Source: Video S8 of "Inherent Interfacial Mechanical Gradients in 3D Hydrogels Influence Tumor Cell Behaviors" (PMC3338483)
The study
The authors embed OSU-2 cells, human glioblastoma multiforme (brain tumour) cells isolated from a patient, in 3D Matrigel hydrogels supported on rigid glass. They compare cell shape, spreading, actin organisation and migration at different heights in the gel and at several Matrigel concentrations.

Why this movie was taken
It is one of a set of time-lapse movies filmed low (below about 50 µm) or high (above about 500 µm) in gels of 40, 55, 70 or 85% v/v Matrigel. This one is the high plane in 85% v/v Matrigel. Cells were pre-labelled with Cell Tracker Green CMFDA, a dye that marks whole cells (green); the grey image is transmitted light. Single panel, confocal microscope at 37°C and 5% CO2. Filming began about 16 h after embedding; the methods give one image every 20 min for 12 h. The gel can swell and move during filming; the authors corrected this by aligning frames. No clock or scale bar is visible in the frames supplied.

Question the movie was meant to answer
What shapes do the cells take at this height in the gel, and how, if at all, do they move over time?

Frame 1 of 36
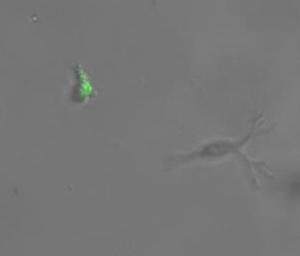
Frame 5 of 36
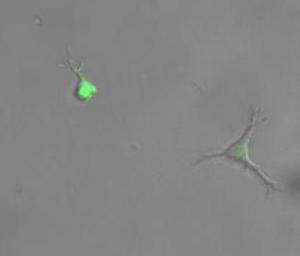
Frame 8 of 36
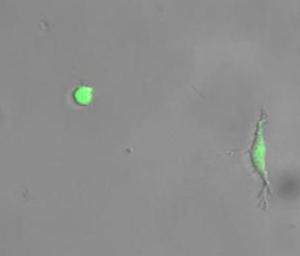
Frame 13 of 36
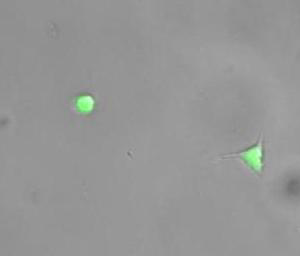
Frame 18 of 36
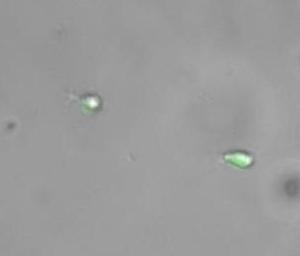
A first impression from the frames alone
Far matrix marker is pulled toward the cell, then partly springs back as the rear process detaches. Seen: from frame 1 to 5 a small speck moves toward the branched cell by several times the drift of other specks. It starts clearly beyond the visible rear tip, at about a body length. In frames 6-9, as the rear process thins and vanishes, it slips back by roughly a third of that displacement and then only drifts. Inference: the withdrawing rear drags matrix over a long distance. Detachment then releases elastic strain and leaves a residual offset, as a viscoelastic or plastic gel would. If so, the rear grip is strong and the load is not confined to the front. It is one speck, and an unseen fibre or a change in depth could contribute.

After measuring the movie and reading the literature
Gel speck moves toward cell, then springs back
In one movie, one tiny speck well beyond the tail of a brain-tumour cell moved about 16 pixels toward the cell and slid back as the tail vanished; this may be gel being stretched and released by the cell, but the cause was not tested.

What is missing comes first: this is one speck and one event in one movie. No marker at known depth, no second on-axis marker and no contractility block is available. The pull and recoil at a retracting rear appears in 0 of 4 other movies opened, though none offers a speck in the same position.

A glioblastoma cell in the high plane of 85% Matrigel begins with a long rear process and two branched front arms. Between frames 3 and 7 the rear shortens, thins and disappears. A speck lies about 48 px beyond the visible rear tip.

The excursion itself is real. The speck moves 17.7 px toward the cell in frames 1-5, while two specks on the left move about 4 px. It then returns 6.4 px by frame 9 while those two continue forward by 7-9 px. Noise is near 1 px and patch correlation is at least 0.84. Its contrast climbs steadily through the reversal, so steady refocusing does not explain it.

One part of the reading should change. 'About a third' recoil is uncorrected. With three drift estimates the pull is 13.5-16 px and recovery by frame 9 is 59%, 77% or 104%. Largely elastic recovery fits; a lasting offset is neither shown nor excluded.

The likeliest cause is that the cell pulled the gel along its axis and released it as the rear let go. Direction and timing support this; the mechanism is untested. Four measurements speak against it. In frames 1-3 the speck moved about 8 px but the visible tip only about 4 (threshold-dependent), which a simple pull at that tip should not produce. A streak above the cell did not follow. The left cell rounds up at the same time, though not in line with the motion. In S7 a rear withdraws over 100 px past a speck that stays within about 2.3 px of drift. Strong rear grip is not demonstrated.

Elsewhere, a speck near a front tip in S7 moved 4.7 px and partly returned: small, and not a rear event. S4 shows no timed reversal and S6 is ambiguous.

The paper treats gel movement as swelling to be corrected and reports no local deformation in the text read or in Figs 6, 7 and S6. Matrix recoil on trailing-edge failure is established in fibre matrices (PMC6414652). What remains is one possible case in Matrigel. Beads at several depths, with and without myosin inhibition, would settle it.

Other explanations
1. Unseen thin cell extension, or a fibre, attached to the speck (about 20%). FOR: speck leads the visible tip in frames 1-3. AGAINST: no line seen by eye between speck and tip in filtered frames; compression could hide one, and it was not measured. Still a cell pull, but not through bulk gel.
2. Local gel flow, swelling or depth change (about 15%). FOR: uneven drift (left specks ~1.5 px/frame, this speck ~0.6 late, right-hand blob leftward late) and changing focus. AGAINST: speck contrast rises 2.7 to 17.7 over frames 1-11 straight through the x reversal at frame 5, so a steady focus shift does not give a reversal.
3. Left-hand cell moves the gel (about 8%). FOR: it withdraws its process and rounds in frames 6-8, the same time. AGAINST: motion is along x, not along the line joining that cell to the speck.
4. Registration or tracking error (about 2%). AGAINST: a frame shift moves all specks alike; they did not move alike.

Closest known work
Nearest: PMC6414652 (opened), slingshot migration. Same: cells stretch the matrix; trailing-edge failure gives sudden recoil, seen with embedded beads. Differs: aligned synthetic fibres, recoil comes with fast cell-body translation, many events.
PMC9395190 (opened): fibroblasts in cell-derived matrix; dipole extension attributed to elastic relaxation after local detachment. Differs: ~8 min cycles, ~2.5 um amplitude.
PMC3316584 (opened): carcinoma cells in collagen; strain energy mapped rising and relaxing between time steps; cytochalasin D recovers the undeformed gel. Differs: collagen, many beads.
PMC6946139 (opened): protrusion retraction tied to local bead displacement in endothelial sprouts.
PMC12914736 (opened at passages): review of 3D traction; says most traction measurements have used collagen, which it questions for glioblastoma.
PMC6863396 (search result only): rear retraction in 3D matrix.
Left as new: only the setting, one glioblastoma cell in Matrigel. No such case appeared in my searches of open titles and abstracts.

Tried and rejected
Automatic blob tracks in four other movies were dominated by cells and defocused objects, so selected clean specks were used. The bottom speck at (70,187) fades and was dropped from drift fits. The debris trail behind the rear could not be tracked (NCC 0.45-0.63), so recoil beside the cell is untested. Left-speck drift over-corrects later (156% recovery by frame 14), hence three models. A tether was looked for by eye only. Rear-tip positions depend on threshold and fail at low thresholds in later frames.

